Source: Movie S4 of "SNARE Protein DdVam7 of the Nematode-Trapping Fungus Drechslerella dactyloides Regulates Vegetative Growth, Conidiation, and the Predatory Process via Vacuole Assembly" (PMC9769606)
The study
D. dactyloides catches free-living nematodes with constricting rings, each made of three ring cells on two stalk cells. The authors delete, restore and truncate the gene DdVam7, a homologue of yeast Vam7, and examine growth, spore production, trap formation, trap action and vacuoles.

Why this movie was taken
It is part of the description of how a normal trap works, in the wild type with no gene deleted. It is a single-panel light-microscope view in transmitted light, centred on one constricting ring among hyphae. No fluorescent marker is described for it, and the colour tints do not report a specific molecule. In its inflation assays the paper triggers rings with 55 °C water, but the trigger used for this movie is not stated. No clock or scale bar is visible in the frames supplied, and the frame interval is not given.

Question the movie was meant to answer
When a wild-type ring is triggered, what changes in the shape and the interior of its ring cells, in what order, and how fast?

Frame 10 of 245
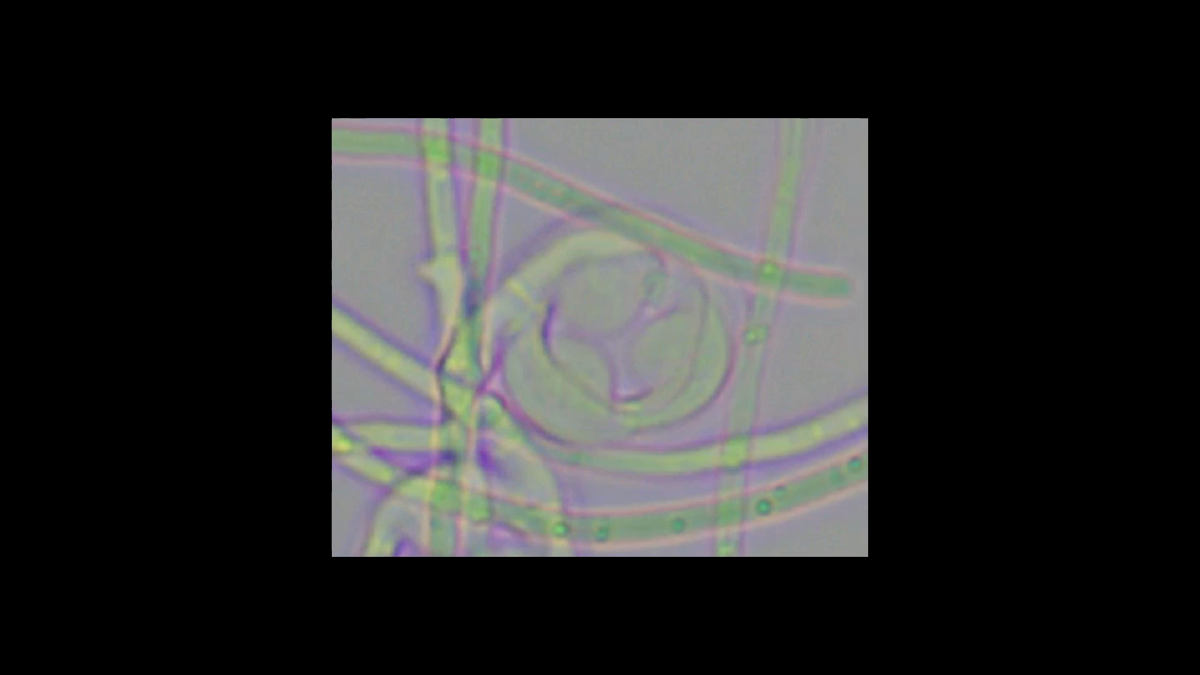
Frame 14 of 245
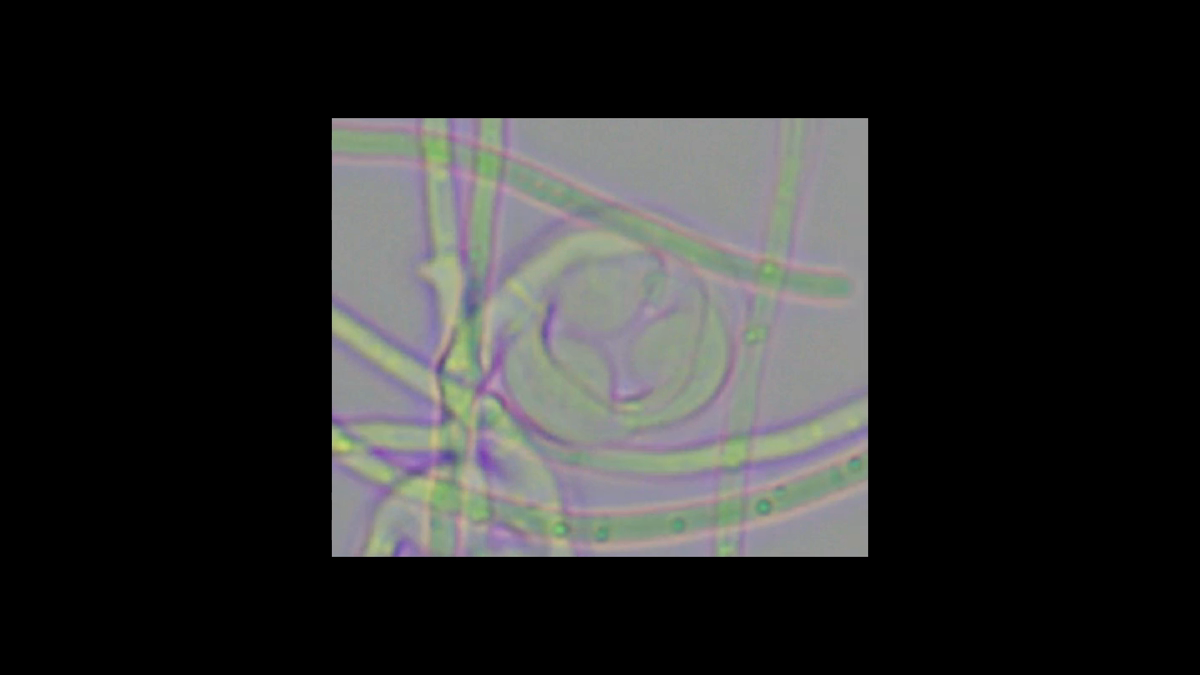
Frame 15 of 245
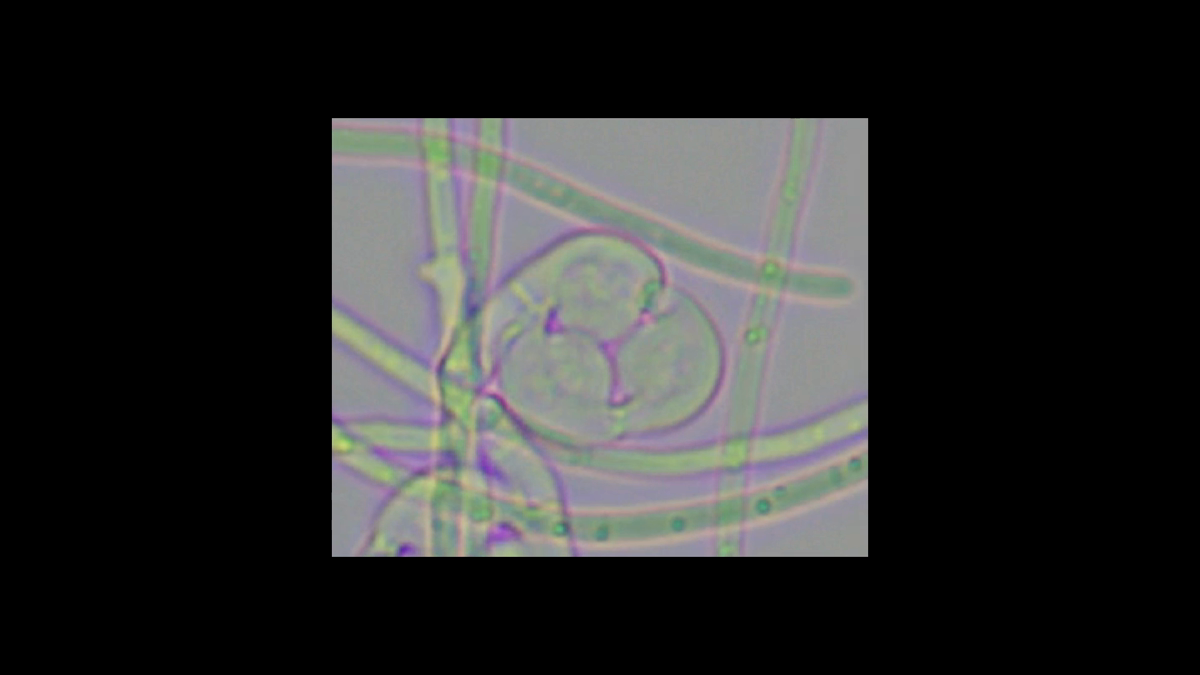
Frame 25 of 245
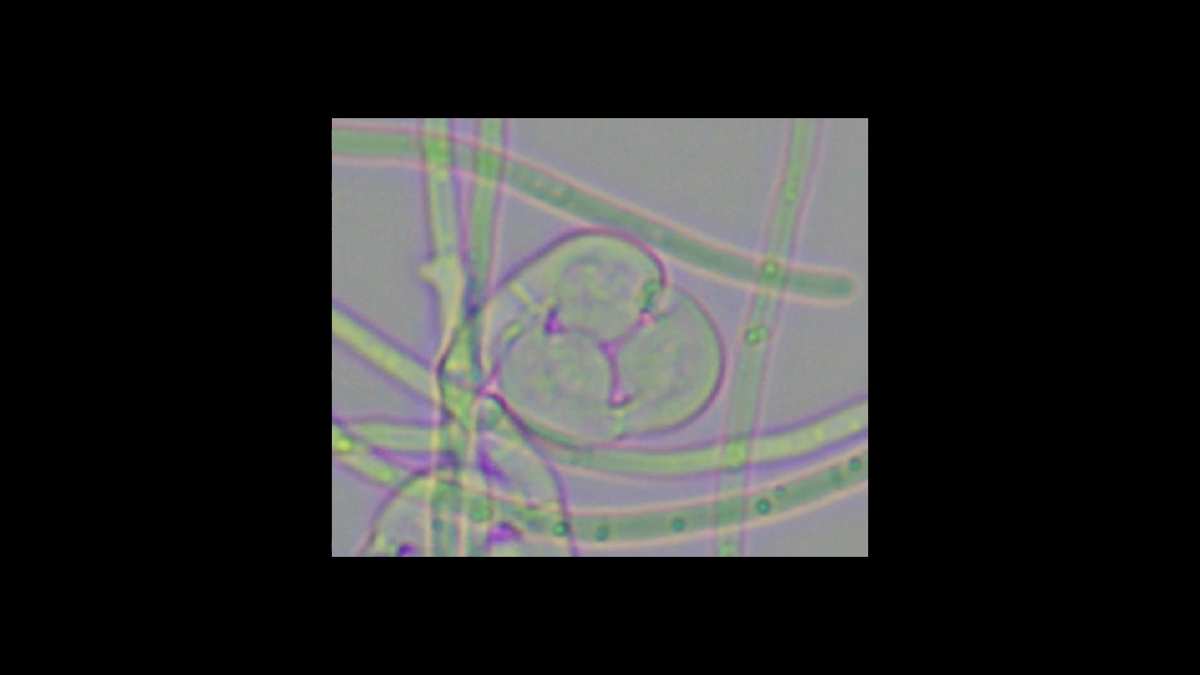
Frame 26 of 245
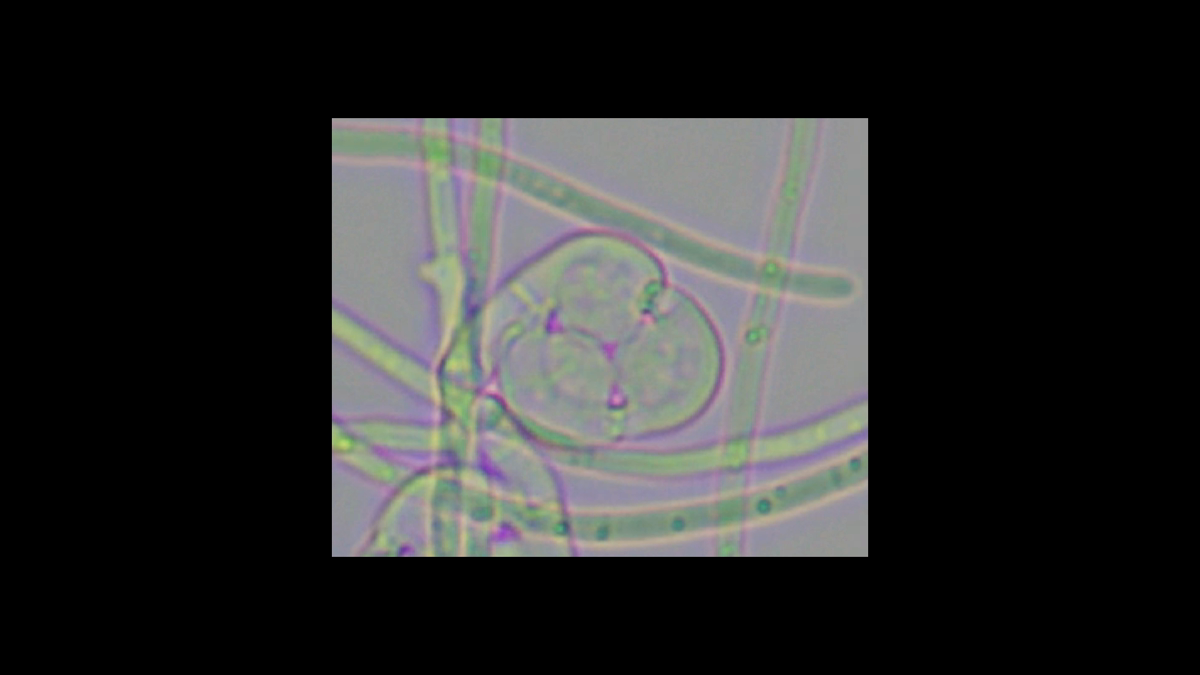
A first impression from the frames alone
Large vacuoles become visible only after the trap has swollen shut. Seen: the cells are ballooned at frame 10 and nearly sealed at 15-26 with pale or finely mottled interiors. Dominant vacuoles appear at 34 (cell beside the stalk), 42 (second cell) and 50-55 (third cell), while the ring outline hardly grows. Inference: a large vacuole is a consequence or stabiliser of inflation and does not start it. This matters for Vam7, because a fusion mutant could fail at a priming or holding step. Limit: only about 30 distinct pictures, and small unresolved vacuoles could fuse during swelling.

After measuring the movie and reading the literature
One large vacuole appears after trap closure
In one trap of this nematode-catching fungus, all three cells had almost closed the ring before each showed a single large vacuole; the source paper already reports this order, and it does not show that vacuoles play no part in the swelling.

A constricting ring closes when its three cells swell inward. The first reader noted that one dominant vacuole per cell becomes visible only after this swelling, and inferred that it does not start it.

What cannot be tested comes first. The movie has no membrane marker, and the main movement falls between two pictures, frames 9 and 10. Neither fusion nor the cause of swelling can be read from it.

The order itself is real in the one fully framed ring. By hand tracing, the free opening is down to 13.6% at frame 10, 6.8% at 15 and 2.6% at 26. Only then do 3 of 3 cells clear: lower-left at 34, right partly at 34 and fully at 42, top at 50-55, while the outline grows about 5% from frame 26 to 55. The one visible cell of a second, cut-off ring follows the same order. Frame 10 is soft, so small vacuoles cannot be judged there, but gradual focus drift does not explain abrupt changes at different pictures in different cells.

The incomplete S5 ring cuts both ways. Its gap is already down to 16.1% at frame 14 although 0 of 3 cells ever form a single large vacuole, so a completed one is not needed for most of the inward movement. Yet that ring never closes further: the gap is 18.0% at the end and its right wall draws in by 7 px, with background shift of at most 0.6 px. A late helping or holding role is therefore as open as a mere consequence. This is one ring against one.

The inference is too broad in one respect. The paper's stained uninflated wild-type ring is already full of small vacuoles, and a partly inflated cell contains irregular spheroids. Unfused vacuoles could enlarge and drive the stroke. What comes late is the single large vacuole, not vacuoles as such.

The finding is in print. The abstract places the large vacuole within about 2.5 s after instant inflation, the discussion says vacuole assembly occurs after inflation, and Figure 4D shows the sequence. A reviewer raised the latency and asked what the vacuole is for; the authors answered with volume accommodation, holding force and impaired maturation in the mutant. The few mutant rings that inflate are granular. A later paper from the same group still proposes vacuole morphogenesis as primary driver. Only the cell-by-cell order is unstated. Time-resolved membrane imaging with vacuole volumes would decide.

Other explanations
These overlap, so the figures do not sum to 100%.
1. Unfused vacuoles enlarge and drive the stroke, fusion follows: about 50%, compatible with the best explanation. For: pre-existing vacuoles, mottle at 15-26. Against: nothing measured; no volume data.
2. Water enters the cytoplasm first, then moves into vacuoles: about 30%. For: interiors clear after closure in S4, and in S5 cell interiors also clear between frames 20 and 30 (top cell +8.5 to -2.0). Against: frame 10 is soft, and colour is not a measure of water.
3. The large vacuole was there earlier but hidden by focus or contrast: about 7%. For: focus drifts through the series. Against: abrupt changes at different pictures in the three cells, mottle in sharper frames 15-26, unfused vacuoles in uninflated rings.
4. Heat or cell damage shapes the late vacuole changes: about 12%. For: hot water is the trigger in the paper's assays, though not stated for this movie; late texture rise in the lower-left cell, 3.0 at frame 55 to 8.0 at 240. Against: inflated cells keep intact vacuoles and plasma membrane in PMC10651832.

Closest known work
Nearest: PMC9769606 (source, opened), same ring and same order, stated as vacuole assembly after inflation. Left over as new: only the unstated cell-by-cell order and the tracing numbers.
PMC10651832 (opened): same species, inflation in 0.1-1 s, large vacuoles in inflated cells, proposes vacuole morphogenesis as primary driver of volume and a membrane reservoir for surface; the passages read do not time vacuole against wall movement.
PMC10607529 (opened): calcium-uptake knockdowns reduce inflation; no vacuole timing in the passages read.
Older ultrastructural papers on constricting rings did not come up in open searches; prior art there is unchecked.

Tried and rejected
Automated violet-pixel gap measure rejected: it also counts vacuoles and fails on the grey opening of frame 9. Automated S4 top-wall position discarded: it jumped between edges. The first S5 gap tracing (15.7%) was about 20 px off the gap and was redone. Timing was not converted to seconds: the file repeats pictures and its frame rate is unknown. Focus change as sole cause considered and rejected. The difference between 16.1% and 18.0% in S5 is small for hand tracing and is used only as 'no further closure'.

